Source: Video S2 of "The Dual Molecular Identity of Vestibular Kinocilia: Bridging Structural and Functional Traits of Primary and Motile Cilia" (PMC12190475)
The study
The authors compare gene expression in adult mouse cochlear and vestibular hair cells, and examine the structure, protein content and behaviour of the kinocilium, the single microtubule-based cilium attached to the actin-rich stereocilia of each vestibular hair bundle.

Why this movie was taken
It is part of the live imaging of acutely dissected bullfrog (Rana catesbiana) vestibular sensory epithelium. The results say semicircular canal crista; the methods describe the saccular macula in frog Ringer solution, so the exact organ is uncertain. Imaging is by transmitted light (DIC, 60x objective), single panel, with no fluorescent marker, genetic change or drug described. The related figure stills were taken at 15 frames per second, at room temperature; this file's real frame interval is not stated. No clock, scale bar or labels are visible in the first and last frames.

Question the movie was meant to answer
How do kinocilia and hair bundles in excised tissue behave over time, and do those in the field behave alike?

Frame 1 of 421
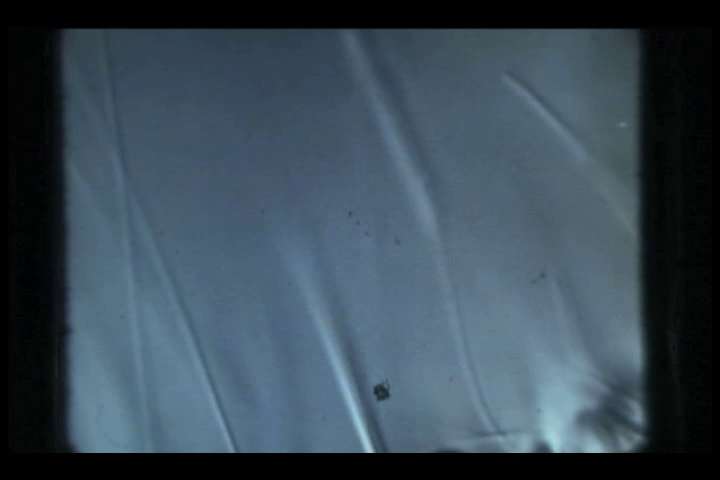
Vestibular hair cells project their bundles from the sensory epithelium, whose edge probably lies just beyond the bottom of this field, with tissue visible at one lower corner. Each bundle pairs actin-filled stereocilia with one kinocilium, a microtubule-based cilium that normally couples the bundle to an overlying cupula or otolithic membrane. When fluid or that membrane moves, the kinocilium pulls the bundle; deflection toward it tensions the tip links, opens transduction channels and depolarises the cell.

Here several very long processes rise from the tissue side into open fluid, some straight, one gently curved, visible only through refractive-index gradients. The thin ones are probably single kinocilia. The thicker ones could be kinocilia still bundled with stereocilia, or groups stuck together, with focus also affecting apparent width. Such length fits a semicircular canal crista better than a saccular macula, where bundles are much shorter, though there is no scale. No cupula is evident, so the shafts may be free of their usual load.

The experiment asks whether these cilia only transmit force passively or also move themselves, as axonemal dynein drives motile cilia elsewhere. One frame cannot show that: a curve may be a beat caught mid-stroke or merely a resting bend. Independent motion of neighbours would argue against shared fluid flow or tissue drift.

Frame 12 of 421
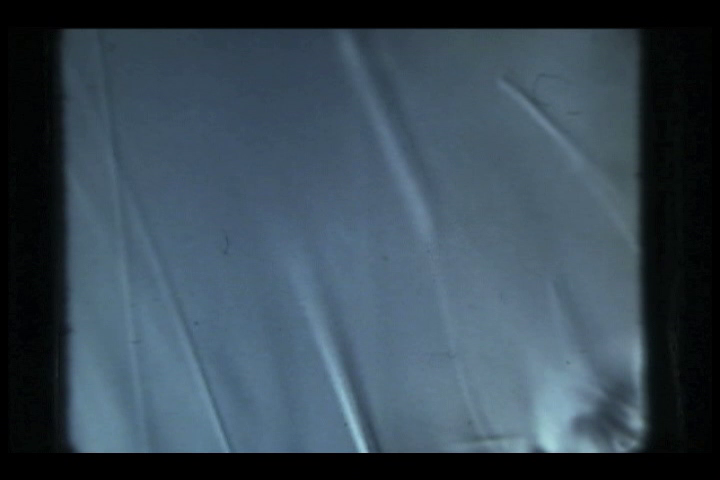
One kinocilium bends strongly, swings and returns, which favours force generated within its own axoneme. Its thin shaft first curves deeply, hooking toward the tissue clump at its tissue end. From frame 6 that curve is released. By frames 8 to 9 a new bend of opposite sense appears near the tissue, and by 11 the shaft lies as a faint diagonal on the clump side. By the current frame it is back, faint and close to its starting line. That is consistent with one three-dimensional beat cycle, though more cycles are needed to show rhythm.

The thin shaft reaches the tissue surface at the field's edge. A companion recording of what is very probably the same field shows more of the tissue, and there the shaft enters between two rounded cells. This lower end is therefore probably the kinocilium's base. The thick segment lies far from the tissue and overlaps the cilium's outer part. It is unlikely to be the cell's stereociliary bundle; it may be several kinocilia lying together.

In motile cilia, dynein slides neighbouring microtubule doublets and structural links turn sliding into bending; something similar is probable here. Several neighbours drift together in this interval, but none bends this way.

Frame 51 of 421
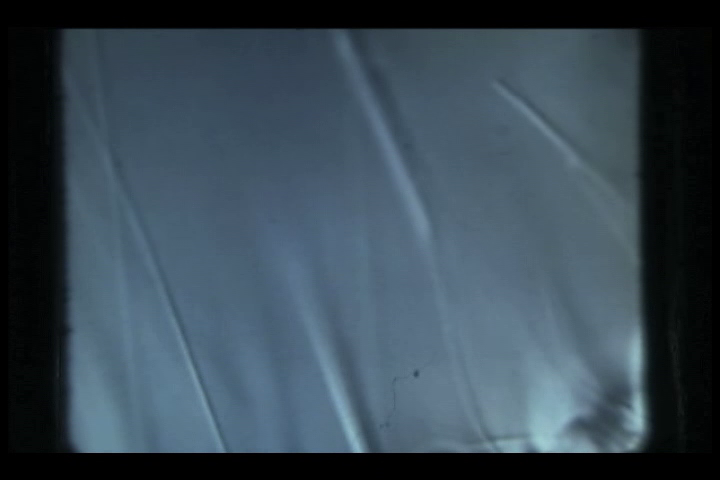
The same kinocilium keeps bending and recovering, which turns the single bend noted earlier into repeated beating. It completes three beats, starting a new bend near frames 13, 25, 38 and 51, so one beat takes about 13 frames. The bends resemble one another, as expected if dynein is activated in a repeating pattern along one axoneme. One frame in five repeats the image before it, so each beat spans only about ten distinct images. That would be near 1.4 Hz if those images were taken at 15 per second, which is not known.

During the deep bend the part nearest the tissue curves toward the clump, while the shaft beyond it lies farther from the clump. Such opposed displacement fits active bending better than uniform flow.

One neighbour is not still. The outer process beyond the thick segment sways at the beat rhythm, by less than a tenth of the cilium's sweep. It leans away as the cilium bends deeply and back as the cilium swings toward the clump. It shows no travelling bend, so it is probably rocked by moving fluid or a shared attachment. The other shafts show only drift and focus changes.

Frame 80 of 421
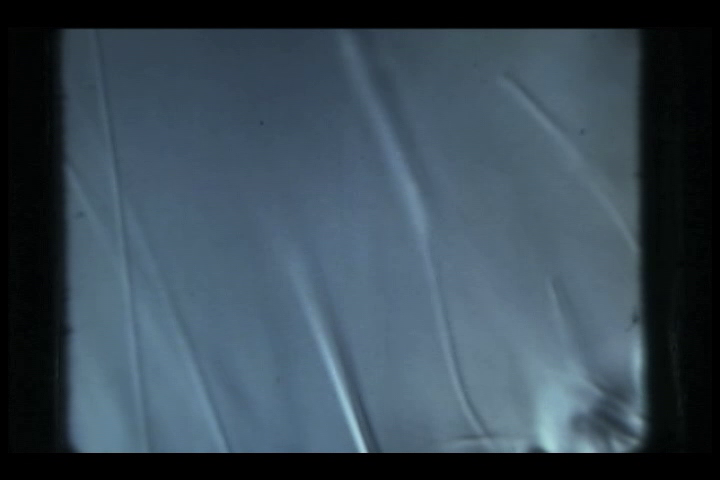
The kinocilium completes two more similar beats, strengthening the case for a rhythmic axonemal oscillator. Each time its shaft forms a deep curve, swings toward the tissue clump and fades, then returns through a straighter, faint phase. Bends begin near frames 51, 66 and 78, consistent with a beat of 13 to 14 frames.

The focal plane shifts during this interval, revealing another thin shaft and a short process rising from the clump; neither need have grown or moved. Because the beat continues in the same order, focus change alone cannot explain it. The short process shows no cycle at all, while the outer process goes on swaying slightly at the beat rhythm. Vigorous bending is therefore confined to one of the visible processes, and any motion it shares with its neighbours is small.

At its deepest bend, the kinocilium's outer part overlaps one side of the thick segment's end, and that segment softens each time the shaft swings away. Either the cilium lies along the segment and adds to its contrast, or it tugs the segment slightly out of plane. Whether any of this reaches the stereocilia and gates transduction channels cannot be seen here.

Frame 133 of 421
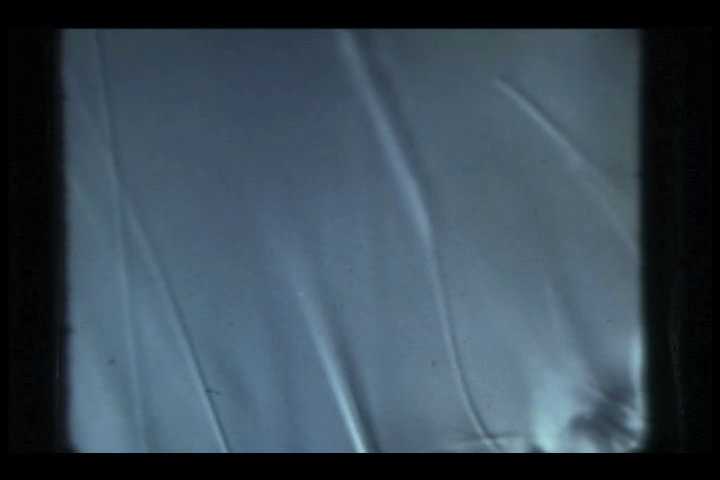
The kinocilium keeps beating without obvious loss of amplitude, as expected of a self-sustaining axonemal oscillator that still has ATP. It completes four beats, with bends starting near frames 78, 93, 106, 120 and 133, so the period stays between 13 and 14 frames. By the current frame it has returned to nearly the same shallow curve as at frame 80.

The thick segment blurs at each swing and sharpens at each bend. The segment lies over the cilium's outer part, so this rhythm could come from the cilium joining and leaving it, or from a gentle tug. Transduction remains unseen.

The outer process keeps swaying in time with the beat, roughly half a cycle out of step with the cilium, and the whole length that can be followed moves by about the same amount. A second active cilium would be expected to pass a bend along its shaft, so passive rocking remains more likely, although a weak synchronised beat is possible. The short process does not cycle. At the end several shafts change sharpness together, one clearer and others fainter, which points to another focus shift.

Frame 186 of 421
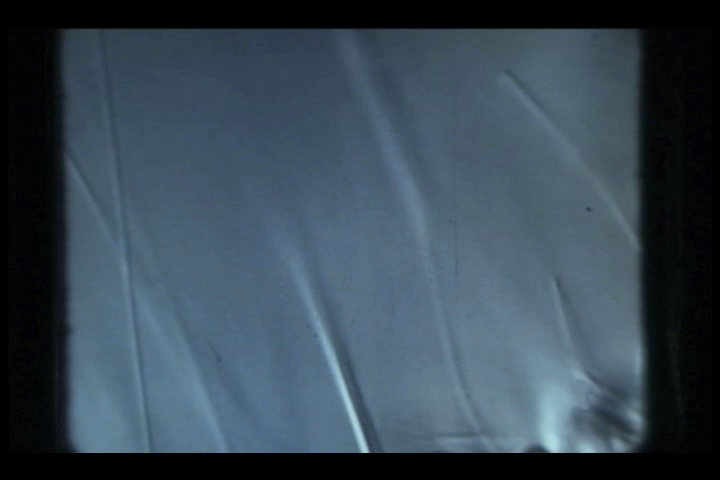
The kinocilium keeps beating at a steady pace, so its axoneme probably still has enough ATP and keeps its dynein cycle regular. It completes four beats of about 13 frames, with bends starting near frames 133, 147, 160, 172 and 187, each followed by an out-of-focus swing toward the tissue clump. It is at a shallow curve in the current frame, entering the next bend. The shapes always follow in the same order, so this is one repeating stroke rather than irregular twitching.

The thick segment is sharpest at the deep bends and stays soft through the swing and much of the return. Focus drift contributes, but the change recurs with each beat, so some of it must come from the cilium's own movement beside or against the segment.

The short process on the clump comes into focus and shows its full length, yet it does not cycle. If it is another kinocilium, it does not share this motility. Its stillness also matters for the outer process, which goes on swaying: rocking of the tissue, or of the whole image, should have moved the short process as well.

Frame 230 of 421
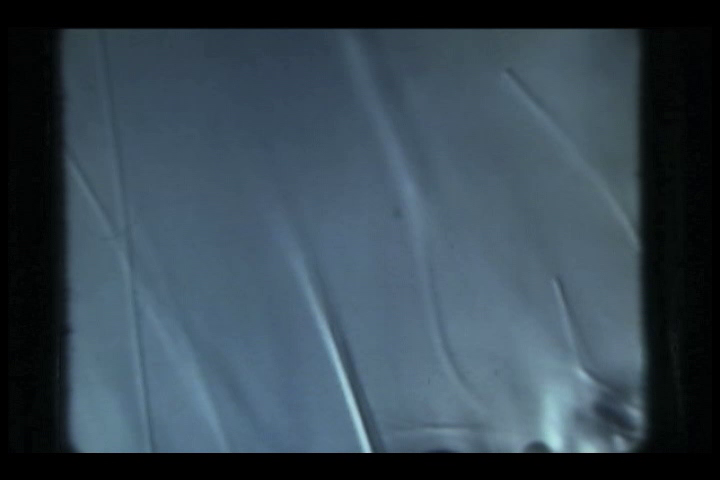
The kinocilium keeps beating through about three more cycles, alternating each time between a bend and an out-of-focus swing toward the tissue clump. New bends begin near frames 187, 200, 212 and 228, so the period stays close to 13 frames. The depth of the bend looks different at 186, 201, 215 and 230 because these views catch successive phases of the stroke, not because the amplitude grows.

At the swing near frames 208 to 209, the shaft lies as a faint, slightly bent line on the clump side of the thick segment. It runs from the tissue up past the segment's blunt end, clearly apart from it. The cilium is therefore not an extension of that end: its outer part passes alongside the segment, and the two separate when the cilium swings.

The current bend looks blurred because focus has moved to the plane of the short process, which still does not cycle. The outer process keeps its small sway at the beat rhythm. Large, self-bending motion is still confined to one visible cilium.

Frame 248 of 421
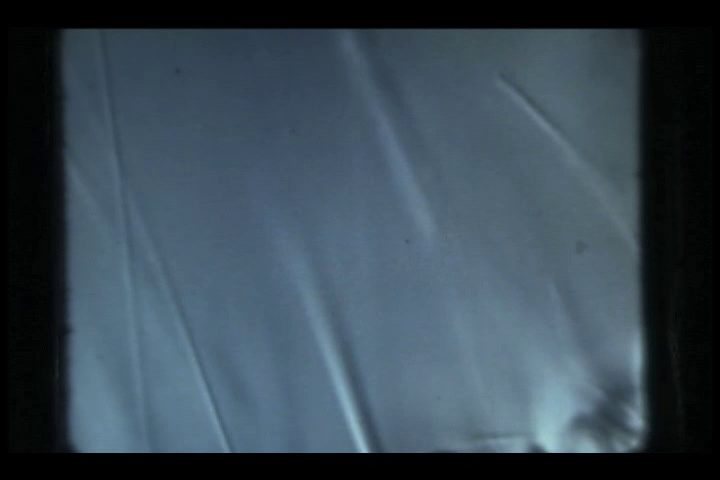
The kinocilium completes one full beat and starts another, and here the beat can be followed within a single cycle. Its hooked deep bend at frame 230 is nearly gone by 233, and the shaft is barely visible around 236 to 239. By 242 it is back as a shallower curve, then it swings away again by 245. That recurrence takes roughly 12 to 13 frames, in the order bend, swing and return. The shaft leaves focus abruptly and stays out for much of the cycle, suggesting a strongly three-dimensional stroke.

The short process stays sharp and still through frame 245, so focus loss alone does not explain the disappearance. The outer process does move: it sways toward the beating cilium around 236, as the shaft swings, and away again by 243, as the next bend forms. Fluid driven by the beat is one likely link between them.

By the current frame a focus shift blurs the short process and sharpens the thick segment's end. Only a faint, straighter line lies below it, too indistinct to assign to a phase of the beat.

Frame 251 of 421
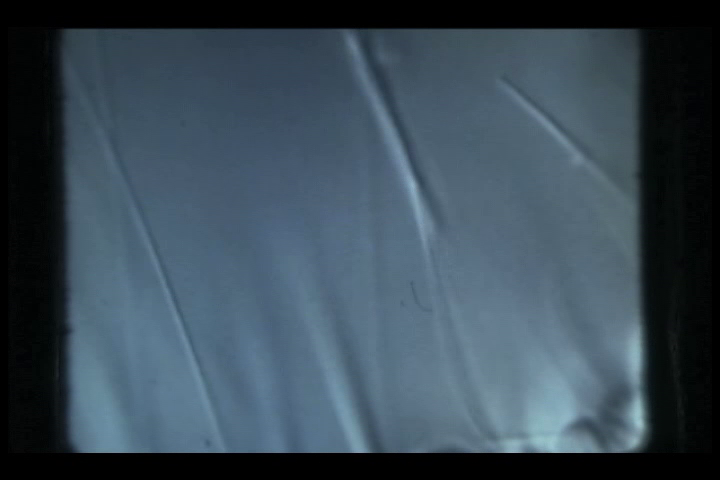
The kinocilium enters a new bend as focus shifts to a plane nearer the thick segment. At frame 250 its shaft appears continuous with the segment's end; by 251 it leaves from the side away from the tissue clump, and a blunt stub of the segment stops beside it. A stub beside a separate shaft is what two overlapping structures would show: the cilium rising from the tissue and running along the segment, rather than growing out of its end.

The cilium is nearly straight where it meets the segment and curves toward the clump near the tissue, so the bending here is concentrated toward its probable base. That fits a beat in which each bend starts close to the cell and then moves outward. The shaft's growing clarity mostly reflects focus, since the short process and other shafts blur or sharpen at the same time. Three frames, about a quarter of the cycle, are too few to follow the stroke through this change.

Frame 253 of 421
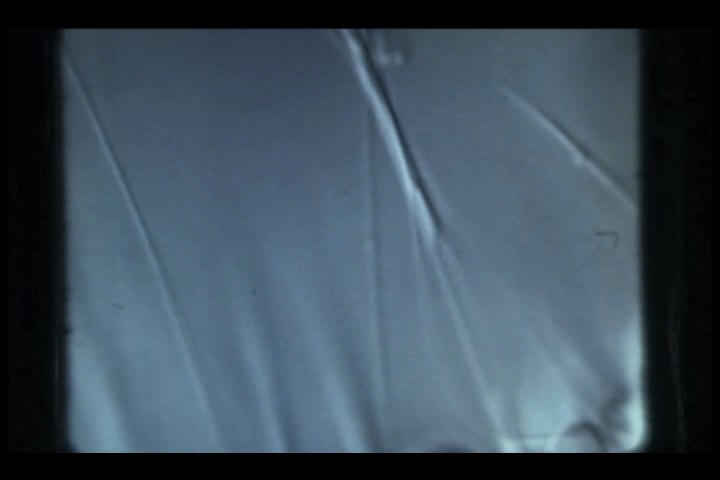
A second, straight process comes into focus beside the beating kinocilium, so two shafts run between the thick segment and the tissue. At frame 252 both are visible: the curved one leaves the side of the segment away from the tissue clump, and the straight one continues from the segment's tip to the tissue. By 253 the curved shaft has moved farther from the clump and survives only as a short, faint line, while the straight one is sharper.

The apparent straightening is therefore not one axoneme relaxing between strokes. One shaft is fading as the beat carries it aside or out of focus, and another is being revealed by the focus shift. The thick segment narrows smoothly into the straight shaft and also has a split edge, so it is probably a group of kinocilia lying together well away from their cells. Such grouping could come from remnants of the cupula or from shafts adhering after dissection; the movie does not show which.

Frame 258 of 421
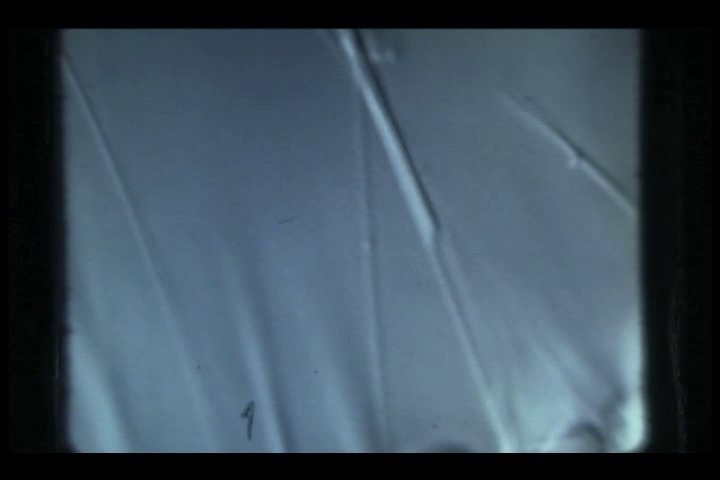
A straight process holds its line from the tissue to the thick segment's tip for five frames, so it is not the cilium that beats. The fainter line on the side away from the tissue clump, probably the beating kinocilium at the end of its bend, fades between frames 253 and 256, and the split in the segment's edge closes with it. That is the moment at which earlier strokes released the bend and began their swing toward the clump, so the beat has probably continued out of focus rather than paused.

Focus is still moving over these frames, so fading alone would not prove motion. Even so, the sharp straight shaft shows what a non-motile neighbour looks like at this depth: it keeps its shape and place while the other line comes and goes. Two processes that both rise from the tissue and meet the same thick segment therefore behave differently. The still one may lack active dynein or be held along its length; its stillness alone cannot separate these.

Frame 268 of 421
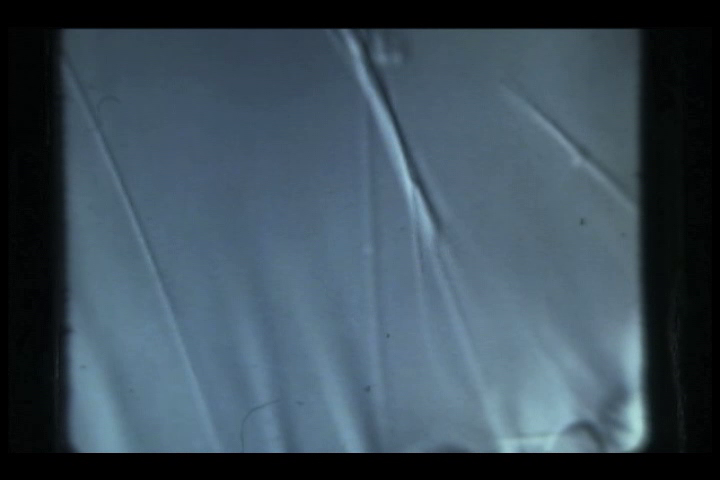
The motile kinocilium is still beating beside a straight, non-motile neighbour. The straight shaft below the thick segment holds its line throughout. Meanwhile, a thin process separates from the segment on the side facing the tissue clump by frames 260 to 262, then is nearly lost by 263. From 266 a thin shaft emerges on the opposite side, and by 268 it is clearly separate and gently curved.

The simplest reading is one axoneme sweeping across the segment, above or below it: clump side during the swing, far side during the bend. A faint line lay on that far side at frames 252 to 253, so it recurs after about 14 frames, close to the earlier rhythm. Two cilia, each visible once, remain possible.

At 260 to 262 the separated shaft can be followed alongside the segment well beyond its tip. The cilium's outer part therefore runs the length of the segment without being firmly fixed to it, at least over the stretch in view. That is expected if it rises from the tissue independently and only lies against, or loosely adheres to, the group.

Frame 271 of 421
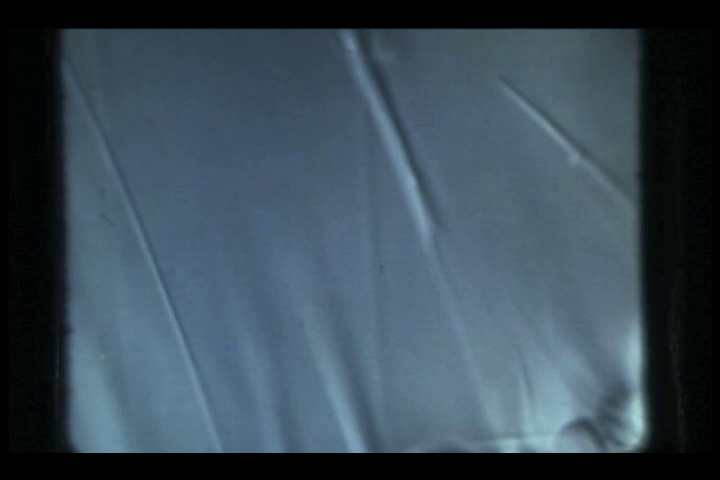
The kinocilium finishes its bend and starts the opposite one, which appears first near the tissue, as expected if dynein activity switches sides close to the base. Through frame 270 its shaft holds a gentle curve on the side of the thick segment away from the tissue clump; frames 268 and 269 are one repeated image, so that hold is brief. By 271 the curve has gone and the split in the segment's edge has closed. A short new line now stands on the clump side, close to the tissue.

That order matches the opening beat, in which release of the deep bend was followed by a new line beside the clump. Focus also changes between 270 and 271, since the straight, non-motile shaft fades and the left-hand shafts shift in sharpness, so the loss of the first curve is partly optical. The short line is unlikely to be the short process coming back into focus, because it lies nearer the cilium's root and has a different slope. One frame cannot yet show that it moves.

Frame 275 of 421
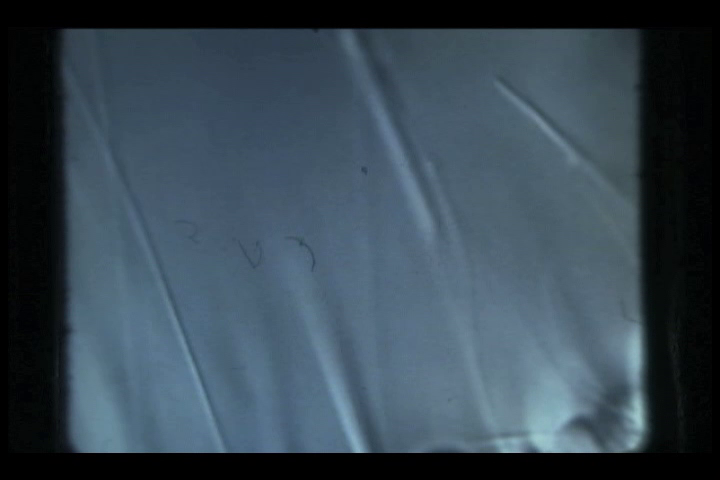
A bend travels along the motile cilium from the tissue toward the thick segment, the direction expected if dynein activity starts near the base and spreads outward. At frame 271 only a short line near the clump is in focus. By 272 a longer curve stands farther from the tissue, and by 273 the shaft lies as a diagonal beside the thick segment's end on the clump side. Frames 273 and 274 repeat one image; by 275 the shaft is closer to the segment and straightening into its return.

In most eukaryotic cilia and flagella the wave runs from base to tip (PMC9536576), so this direction supports placing the cilium's base at the tissue. In the switching model, dyneins on one side of the axoneme drive a bend, that active region moves along the axoneme, and the reverse bend comes from switching sides (PMC6249098).

The outer process and the straight shaft keep their general lines, so focus drift alone is unlikely. A similar clump-side separation appeared at frames 260 to 262, about 12 frames earlier, so the rhythm has continued.

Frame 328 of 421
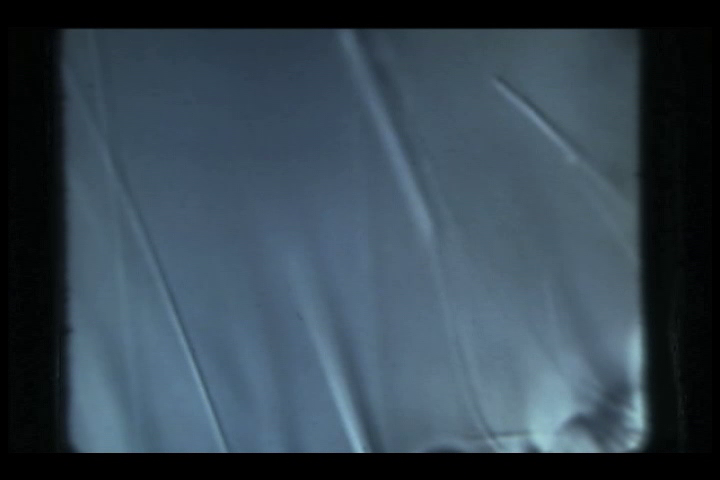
The kinocilium is still beating at full amplitude, now faster, so its axoneme probably retains both ATP and working dynein. New bends begin near frames 277, 287, 297, 307 and 319, and by the current frame the shaft is returning for another. That is nearly five beats of 10 to 12 frames, compared with about 13 in the first half of the movie. ATP, calcium or second messengers could have changed dynein activity. The change follows the disturbance of focus, however, so altered conditions or uneven filming are also possible.

Each stroke keeps its order: the deep hook (310), the diagonal on the clump side (284, 293, 305) and the straighter return (319, 328). At 310 the shaft leaves the side of the segment away from the clump and a blunt end stops beside it.

The straight, non-motile neighbour has not gone. When the cilium swings aside, a faint straight line still runs from the segment's tip to the tissue, now out of focus but in the same place. The short process stays still, and the outer process again sways at the faster rhythm.

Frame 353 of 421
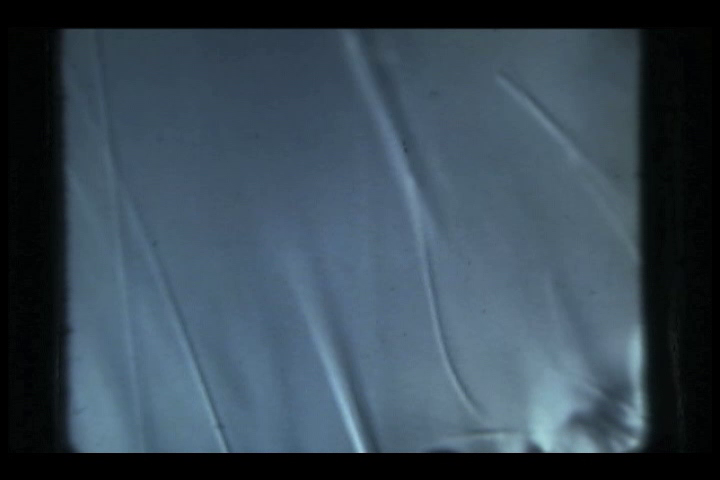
The kinocilium repeats one stroke in the same order twice, supporting a single axoneme that beats through three dimensions. It approaches the thick segment's tip (328 to 330, then 340 to 341), bends deeply on the side away from the tissue clump (332 to 335, then 342 to 345), then swings across to the clump side (337 to 338, then 347 to 349). The third bend is under way at 353. Successive bends are 10 to 11 frames apart.

In each swing a kink appears beside the clump and has moved outward by the next frames, so the bend again travels from the tissue toward the segment. While the cilium is aside, a second, straight line is visible from the segment's tip to the tissue (337, 338, 347 to 349). This is the non-motile neighbour: two shafts seen at once cannot be one cilium at different phases.

The thick segment is sharp at the bends and softens during the swings, more at 347 to 349 than at 336 to 338. The rhythm of this softening follows the beat, but its depth also depends on focus. The short process shows no cycle; the outer process sways slightly with the beat.

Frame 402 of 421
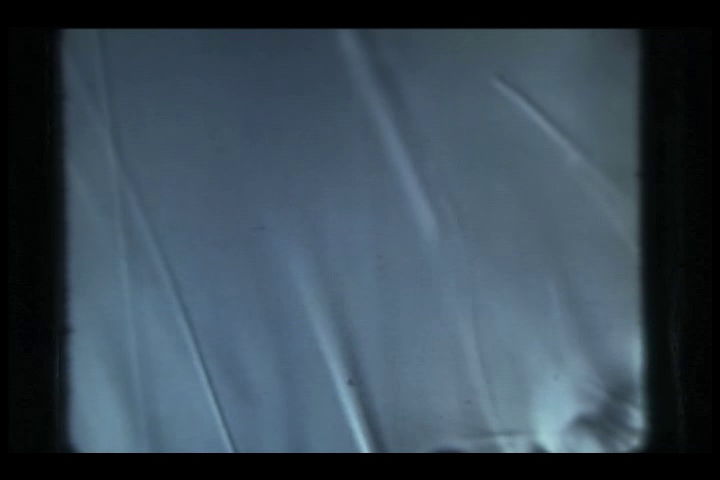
The kinocilium keeps beating with the same shapes and no obvious loss of amplitude, holding its faster rhythm. Bends begin near frames 352, 361, 372, 382 and 393, and by the current frame the shaft is returning from its swing for the next. That is nearly five beats of about 10.5 frames, or eight to nine distinct images each. A steady new pace suggests that the oscillator settled at a different rate rather than drifting, perhaps through ATP supply or dynein regulation. Uneven film speed would look the same, because the outer process, the only other moving part, follows the beat.

At 385 to 386 the shaft leaves the side of the thick segment away from the tissue clump, and the segment's end stands as a blunt stub beside it. By 390 to 391 the shaft has crossed to the clump side, where it can be followed past that end, clearly separate from it. The cilium's outer part is thus free to slide or lift across the segment.

The outer process still rocks by less than a tenth of the cilium's sweep. The remaining neighbours show little beyond drift.

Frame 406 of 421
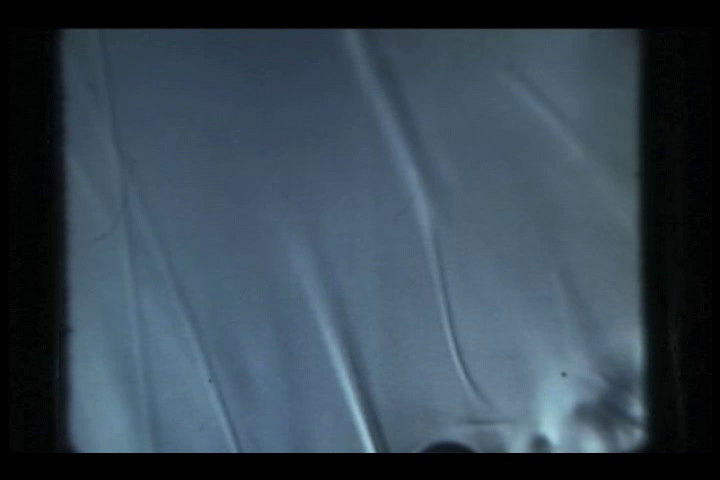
The kinocilium makes its return stroke and begins the next bend, probably as dynein activity shifts between opposite sides of its axoneme. Its shaft starts as a faint line offset toward the tissue clump, comes into line with the thick segment's tip by frames 403 to 404, then curves more deeply by 405. By 406 it lies on the side of the tip away from the clump, and its tissue end hooks toward the clump. The sequence of clump side, tip and far side matches that of frames 338 to 345.

The tissue itself shifts at the same time: a rounded cell surface rises into view at the field's edge, and the outer process and the shafts on the far side all move in the direction opposite to the kinocilium. Drift therefore cannot produce the stroke, since the cilium moves against it. It does interrupt the outer process's small rhythmic sway, and focus change blurs that process by 406. Four frames cannot establish a period.

